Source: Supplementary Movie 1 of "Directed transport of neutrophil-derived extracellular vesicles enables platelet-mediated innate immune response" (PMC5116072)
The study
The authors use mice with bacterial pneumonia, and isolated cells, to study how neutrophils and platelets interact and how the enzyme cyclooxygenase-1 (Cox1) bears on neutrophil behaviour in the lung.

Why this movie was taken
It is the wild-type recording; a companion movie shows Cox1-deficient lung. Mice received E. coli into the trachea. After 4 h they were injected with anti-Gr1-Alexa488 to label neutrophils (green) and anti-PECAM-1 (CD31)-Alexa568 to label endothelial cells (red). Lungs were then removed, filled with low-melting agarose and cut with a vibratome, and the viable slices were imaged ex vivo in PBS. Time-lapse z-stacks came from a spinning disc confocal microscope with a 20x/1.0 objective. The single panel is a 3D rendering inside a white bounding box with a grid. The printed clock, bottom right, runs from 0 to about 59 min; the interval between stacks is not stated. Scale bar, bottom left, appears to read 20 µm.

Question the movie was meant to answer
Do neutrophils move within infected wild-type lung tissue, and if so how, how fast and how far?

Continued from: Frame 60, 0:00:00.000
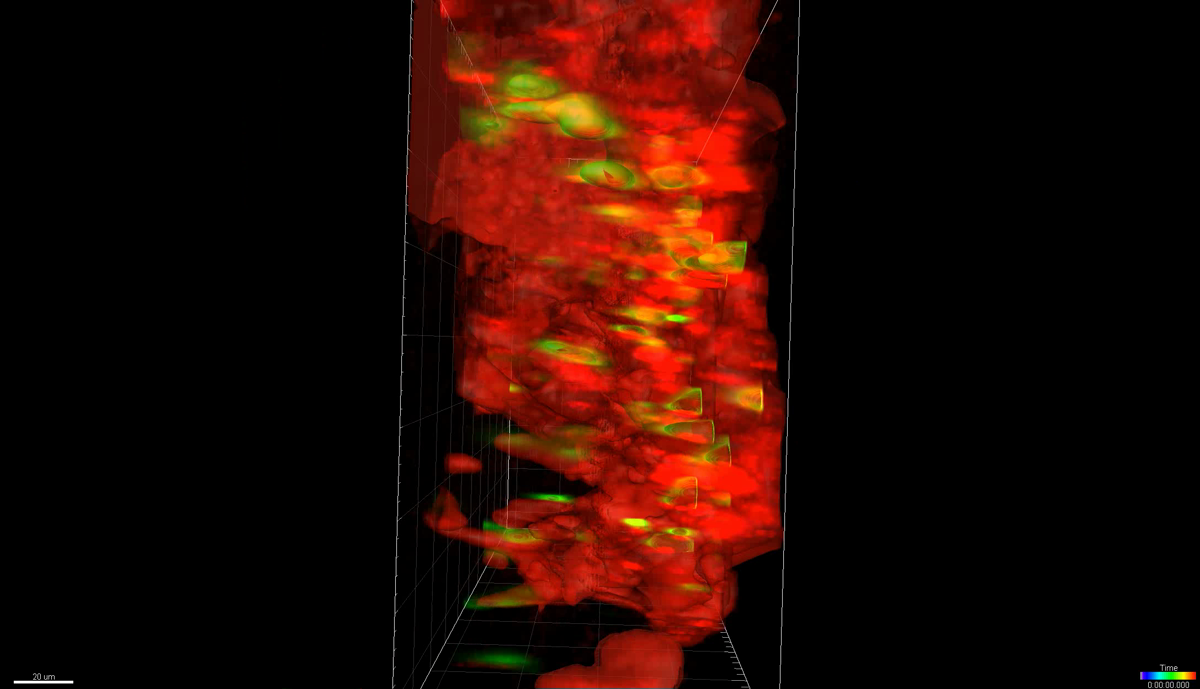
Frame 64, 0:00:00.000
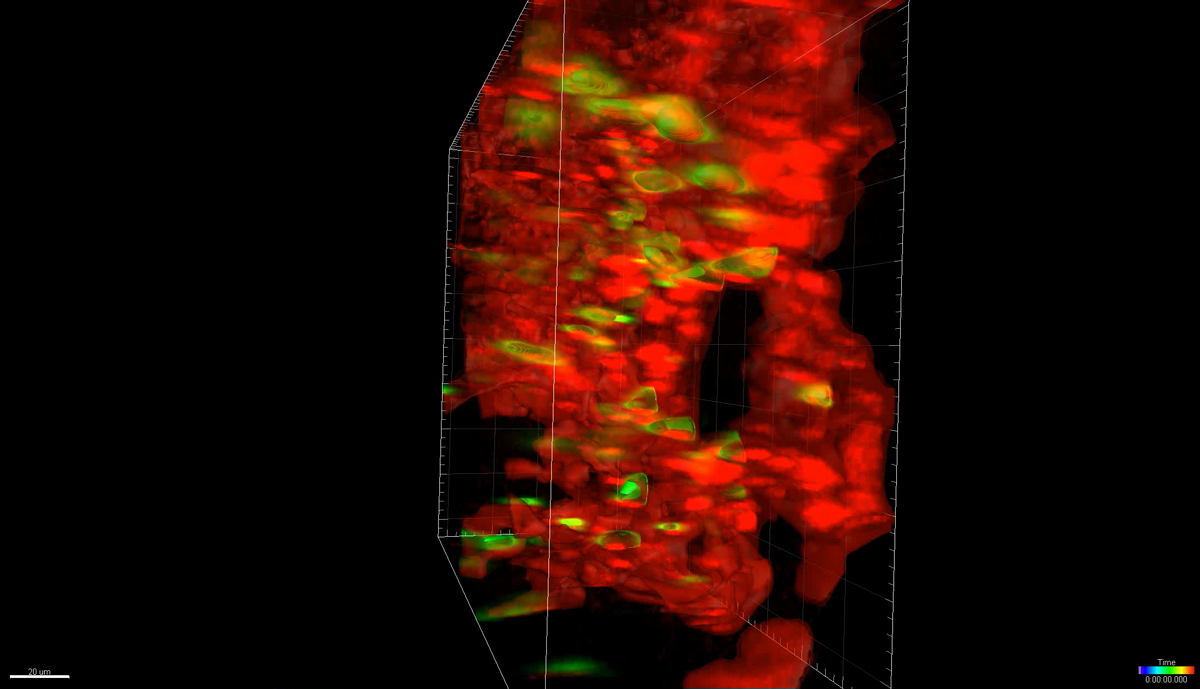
No biological time has passed: the clock is still at zero, and the neutrophils hold their places while the volume turns away from edge-on. An airspace reopens as a narrow gap that widens with the angle and shows no Gr1-positive cell inside. Gr1-positive cells border it at both ends, with a truncated group on the septum above and others on the septum below. One lone cell sits on the PECAM-1-positive sheet forming its side wall. This again places the neutrophils in or on the alveolar walls, where emigrating cells would have to cross endothelium and epithelium, though preparation may have emptied the airspace.

Two cells that overlapped near the upper septum now separate, so that apparent contact was projection and not a neutrophil pair. One lower cell gains a bright interior patch, probably its far inner surface seen through the truncated face; it does not show Gr1 uptake or activation.

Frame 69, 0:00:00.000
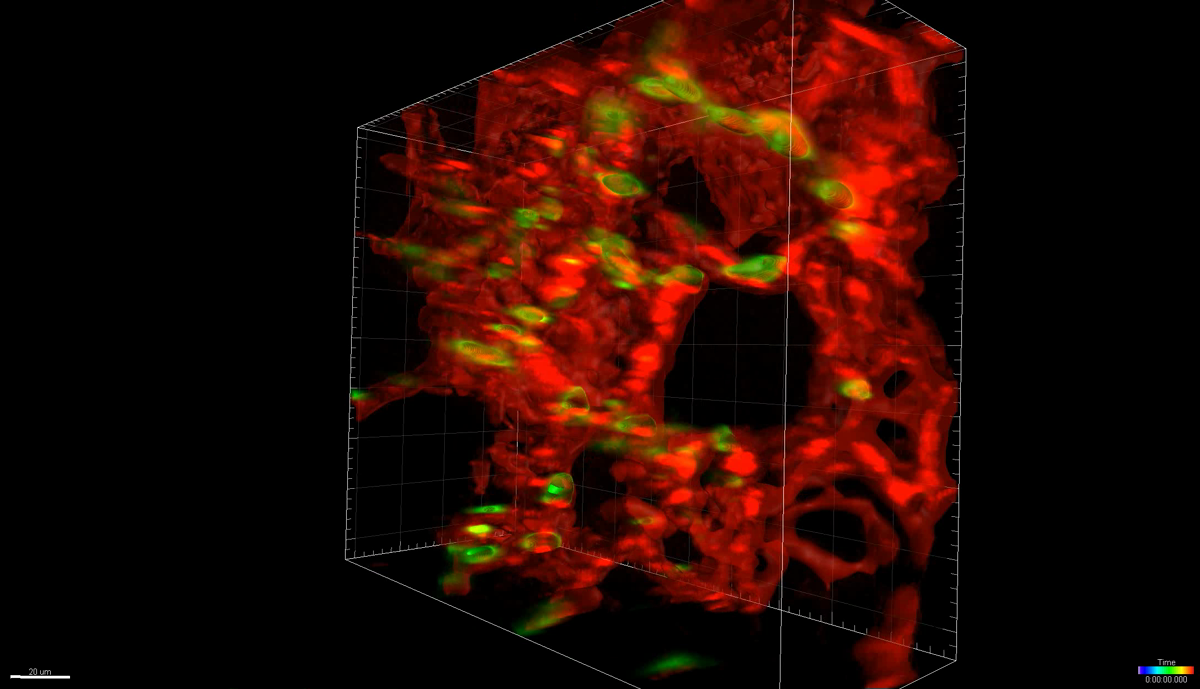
No biological time has passed: the clock is still at zero, and the neutrophils keep their places on the alveolar walls as the volume turns back toward its original face.

The airspace is now open right through, with the PECAM-1-positive sheet carrying the lone Gr1-positive cell along its side. That cell is probably the one at the capillary junction, since capillary loops reappear beside it.

A second airspace opens above, leaving a narrow septum between the two. One elongated neutrophil lies along this septum, with endothelium touching its ends. With airspace on both sides, it has little room except in a capillary, in the thin interstitium or on the wall surface. It looks about 20 µm long, but neighbouring signals are drawn out the same way in this oblique view, so its length is not evidence of squeezing or crawling. Its apparent overlap with PECAM-1 drops as the view turns, so the earlier overlap was at least partly projection and cannot show that it is intravascular.

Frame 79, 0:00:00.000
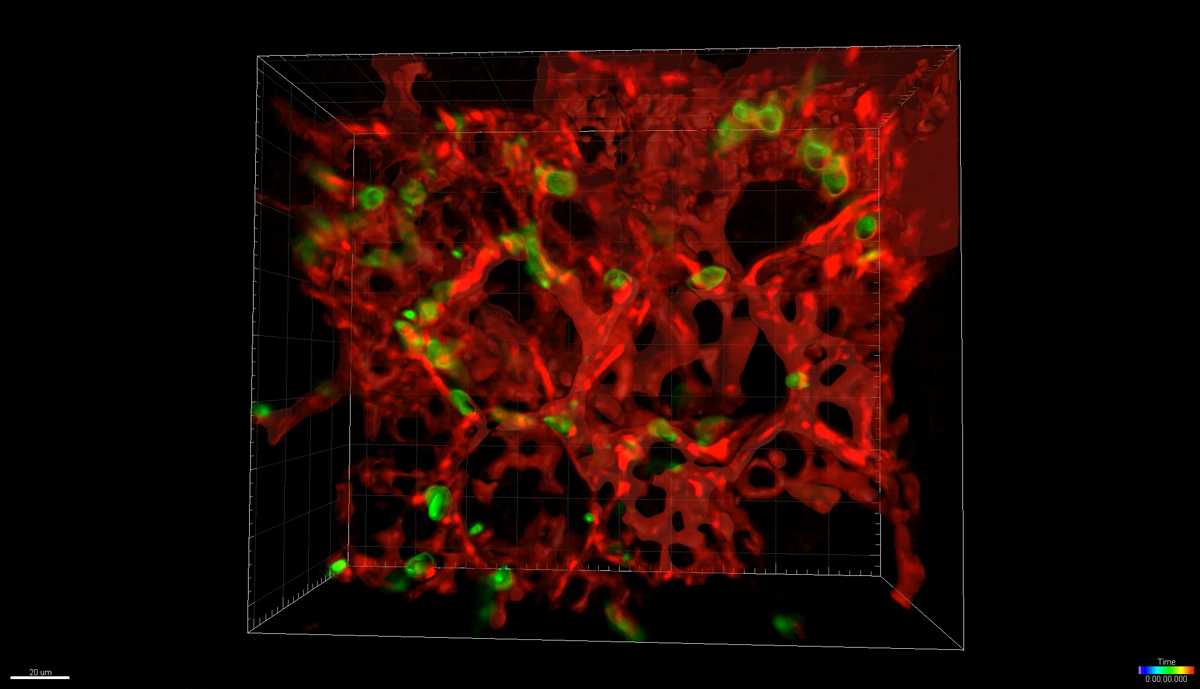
No biological time has passed: the clock is still at zero, and the neutrophils keep their places as the volume turns almost face-on.

The lone Gr1-positive cell stays on the same wall throughout the turn and ends at the junction between pillar-pierced capillaries, confirming it as the junction cell. The opposite capillary sheet now swings across the airspace, so this alveolus has PECAM-1-positive mesh on both sides.

The neutrophil on the narrow septum shortens from roughly 20 to 11 µm as the view turns, so most of its earlier length was depth blur. It is a modest oval seated between endothelial segments, possibly in a capillary. The drawn-out chain above the upper airspace likewise resolves into rounded, rimmed cells, some apparently touching.

A faint Gr1 signal appears behind the turning sheet. It could be a deep septal cell or one in the airspace, so calling that airspace empty was too firm.

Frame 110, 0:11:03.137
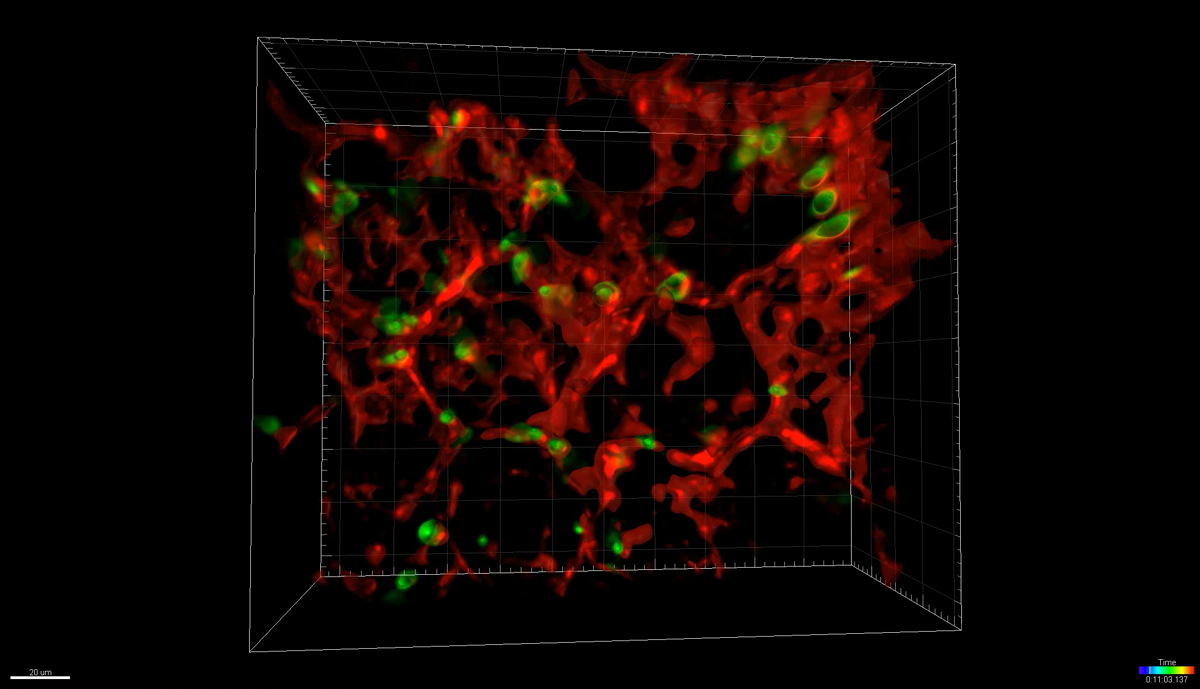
Time is now running, and some neutrophils are actively moving. The cell on the narrow septum first extends a point along the wall, then from about 4 to 10 minutes swings out over the upper airspace while its base stays near the endothelium, and by 11 minutes has pulled back into a rounded shape only a few micrometres from its start. With no circulation, and the junction cell and rimmed neighbour fixed to within a micrometre or two, this is probably actin-driven probing by an adherent neutrophil. Its reach beyond visible PECAM-1 weakens my suggestion that it sits in a capillary, though overlap in depth remains possible.

At the upper side, a rounded neutrophil fades as a long, rimmed one brightens beside it along the vessel. One cell could have shifted into line with the vessel, or two could have traded visibility in depth. The cell that looked long when the volume was turned stays a single compact body face-on, supporting depth blur, while a drawn-out signal on the central vessel resolves into separate rounded neutrophils.

PECAM-1-positive sheets and several lower Gr1-positive cells disappear together, which points to focal drift or fading signal rather than endothelial breakdown or emigration.

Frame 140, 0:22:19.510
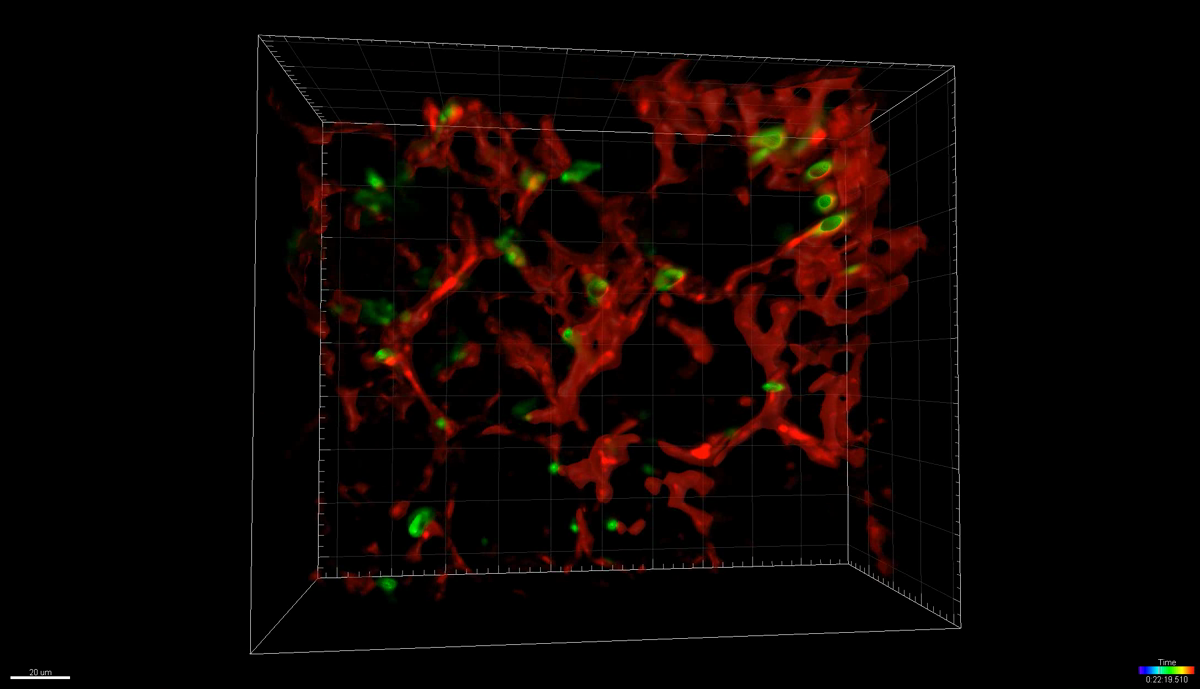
Individual neutrophils now travel as well as probe. One on the central vessel stretches along the PECAM-1-positive wall, a dim extension ahead of a bright Gr1 patch, then its rear catches up and it rounds into a compact cell. It moves nearly 20 µm, about 15 µm of this within some six minutes, while the rimmed neighbour and the junction cell barely shift, so drift cannot explain it. This extend-and-retract sequence fits actin-driven crawling with myosin-assisted rear retraction, although the movie cannot show whether the cell is in the lumen or outside it.

At the upper capillary wall, one of two touching Gr1-positive bodies elongates away from its partner, which stays put, and ends roughly 16 µm from it. Two neutrophils in contact probably separated. The leader now shows little PECAM-1 overlap, which could mean exit from a vessel or simply unrendered endothelium.

The septum cell no longer makes its large excursion and remains near its perch. Fine capillaries and lower Gr1-positive cells keep fading together, so those losses still cannot be counted as migration.

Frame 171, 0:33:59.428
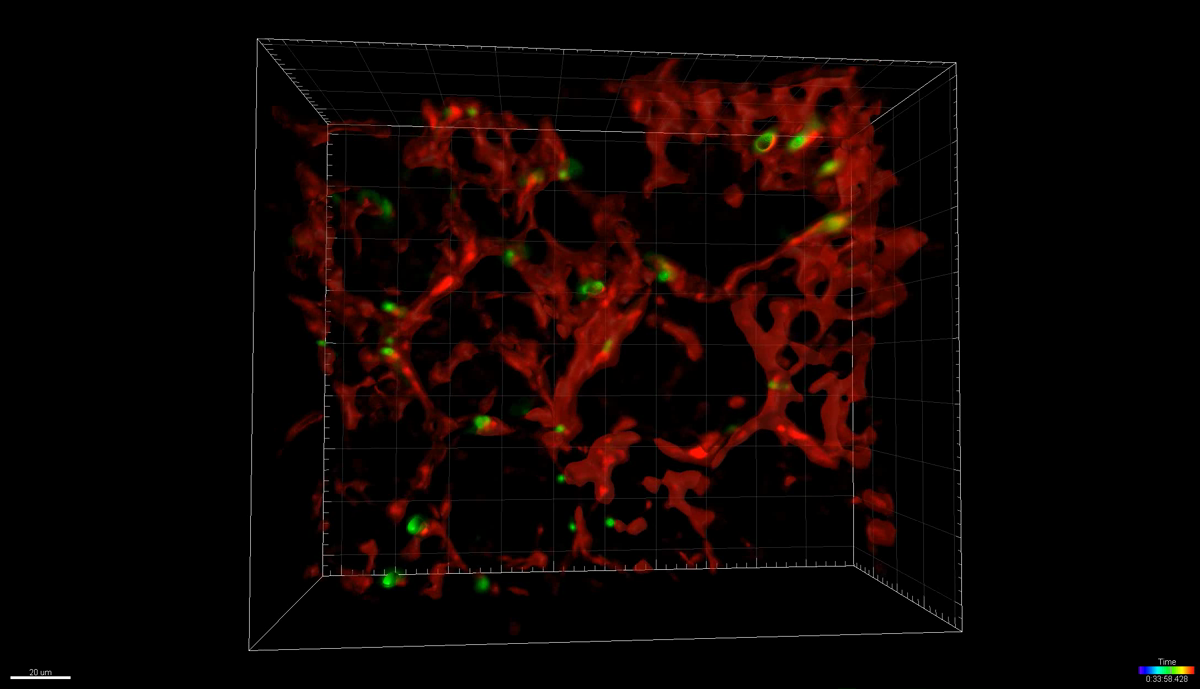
Neutrophils now divide into travellers and anchored probers. The central-vessel traveller sets off again, moving about 13 µm across the vessel, most of it between about 25 and 28 minutes at 3–4 µm/min, while its rimmed neighbour stays put. It ends dimmer and overlaps PECAM-1, so it may have slipped behind or into a capillary. A neutrophil entering at the lower edge covers roughly 16 µm in about six minutes, then slows. Such stop-and-go displacement fits crawling with pauses, though motion in depth is hard to judge.

The septum cell keeps changing shape with little net travel. The leader at the upper capillary wall likewise keeps a bright base beside the endothelium while a dim extension swings and shortens. Its poor PECAM-1 overlap was therefore probably an overhanging protrusion, weakening my suggestion of vessel exit.

In the upper row, one neutrophil shifts about 8 µm until it overlaps the long cell on the vessel, in contact or only in projection. Nearby, another slides about 7 µm out from beside a rimmed neighbour within the last three minutes. The junction cell dims without moving, and several rimmed cells shrink or fill in, more likely from focal drift than a change in cell state.

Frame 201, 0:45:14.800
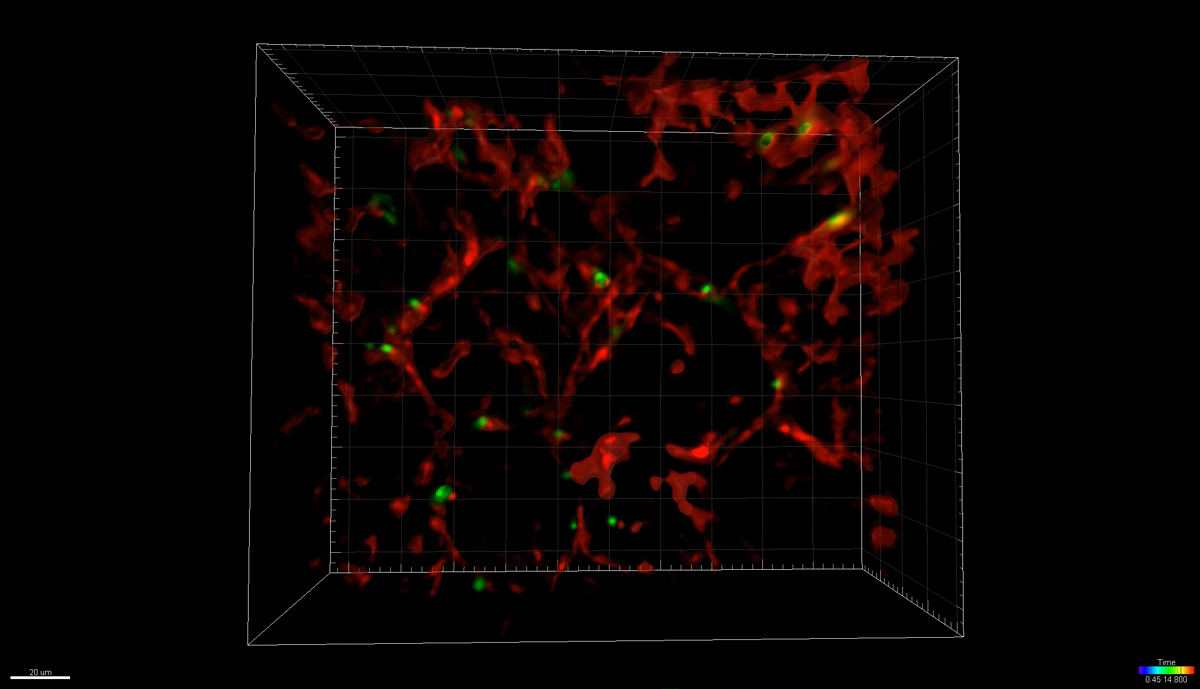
The septum neutrophil, which I had classed as an anchored prober, now travels, so probing and travelling are better read as interchangeable states than as separate cell types. It advances about 13 µm along the narrow septum in 11 minutes, fastest midway, with a dim extension ahead and the brighter Gr1 patch behind. That fits a polarised crawling cell; the bright patch may be label gathered at the rear, or the front may simply lie deeper. Following the septum suggests guidance by the capillary or adjoining wall.

A neutrophil above the lower edge creeps, then jumps about 7 µm within the last two minutes or so, and one of a pair on the left vessel slides about 8 µm along the endothelium while its partner stays. The leader at the upper capillary wall slips about 5 µm back toward its partner, so it was not fixed either; the junction cell remains anchored.

PECAM-1 sheets thin abruptly to strands across several septa as rimmed neutrophils dim, again suggesting lost focus or signal rather than endothelial breakdown. A lower-edge neutrophil's disappearance therefore cannot be counted as emigration.

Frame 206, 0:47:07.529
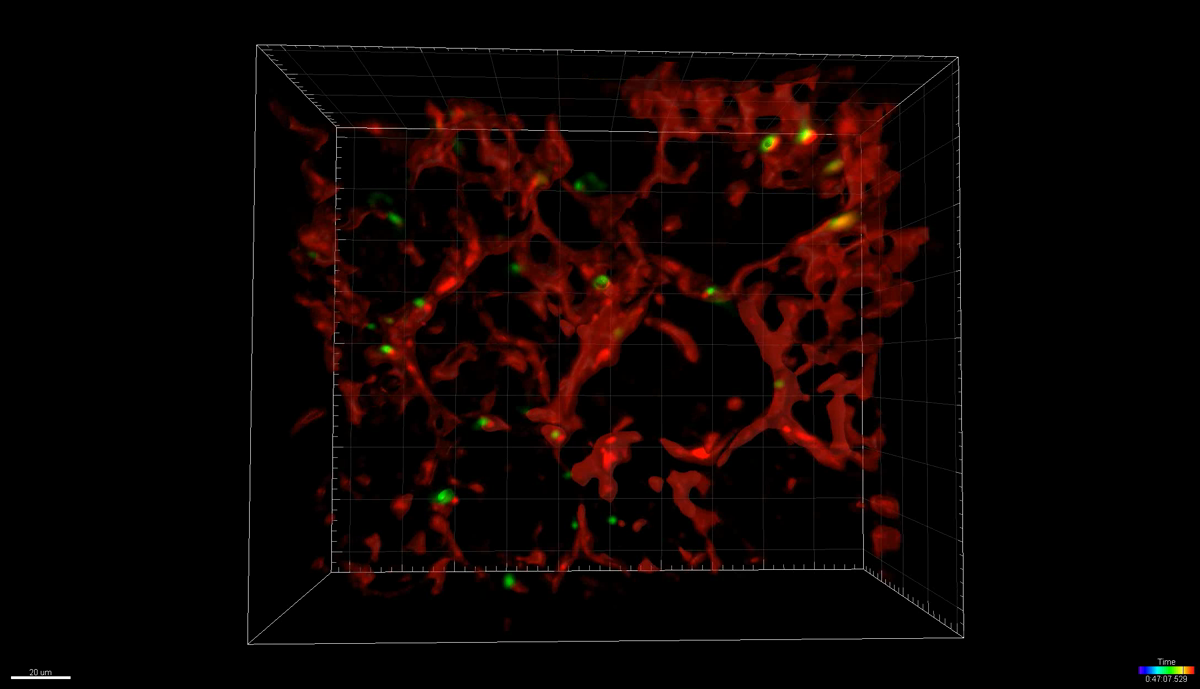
The endothelium was never lost: PECAM-1-positive sheets return within about a minute, their vessels and pillar holes in the same places, far too fast and complete for regrowth. The rimmed neutrophil on the central vessel regains its ring in the same step, supporting focal change over injury. The junction cell dims as the sheet reappears over it, so this is not evidence of Gr1 loss or movement.

Against this restored capillary bed, a second neutrophil, farther out at the lower edge, crawls about 10 µm in under two minutes in two similar steps, while the one that jumped earlier now stays put. Roughly 5 µm/min fits active amoeboid migration. The upper-wall leader reverses and shifts about 8 µm away from its partner toward the upper airspace, leaving most visible PECAM-1 overlap; this could be emigration, or travel along unrendered wall.

The septum neutrophil moves only about 2 µm, so it has largely paused after its run, supporting switching between travel and arrest. The two rimmed cells at the upper capillary bed brighten abruptly in place, probably through focus, not activation.

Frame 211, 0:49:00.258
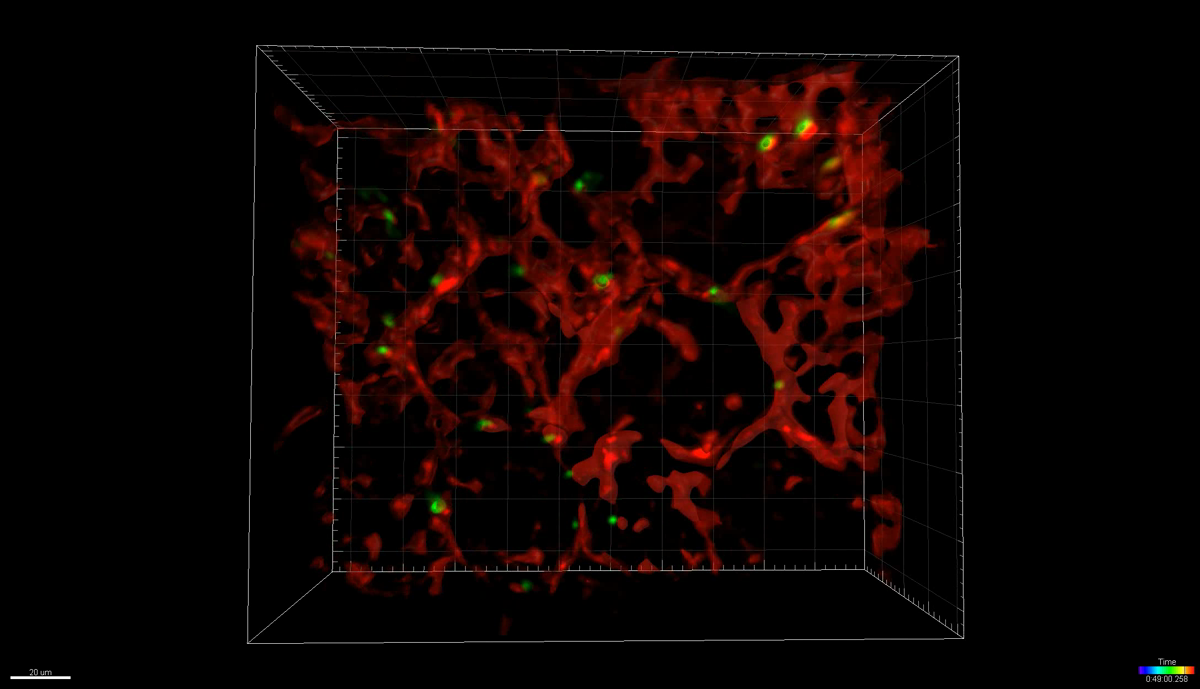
The neutrophil pair on the left vessel keeps diverging. The upper cell makes another run of about 9 µm along the endothelium while its partner barely shifts, fitting crawling in bursts with the vessel as a track. The image refreshes only about once a minute, and the whole run falls within one refresh, so this cell reached roughly 9 µm/min or more. A Gr1 signal that brightens between them could be a third cell coming into view.

The lower-edge neutrophil slows to about 6 µm over the interval and dims, perhaps leaving the imaged depth. The septum cell holds its place with a shorter dim extension still pointing forward, so it has slowed without clearly losing polarity.

PECAM-1 briefly reveals an almost continuous capillary mesh, then drops back to strands, while Gr1-positive cells largely keep their places. Signal detection in that channel probably contributes more than the focal drift I favoured. The upper-wall leader, now paused, then overlaps endothelium bordering the airspace, so my suggestion of emigration weakens in favour of travel along unrendered wall.

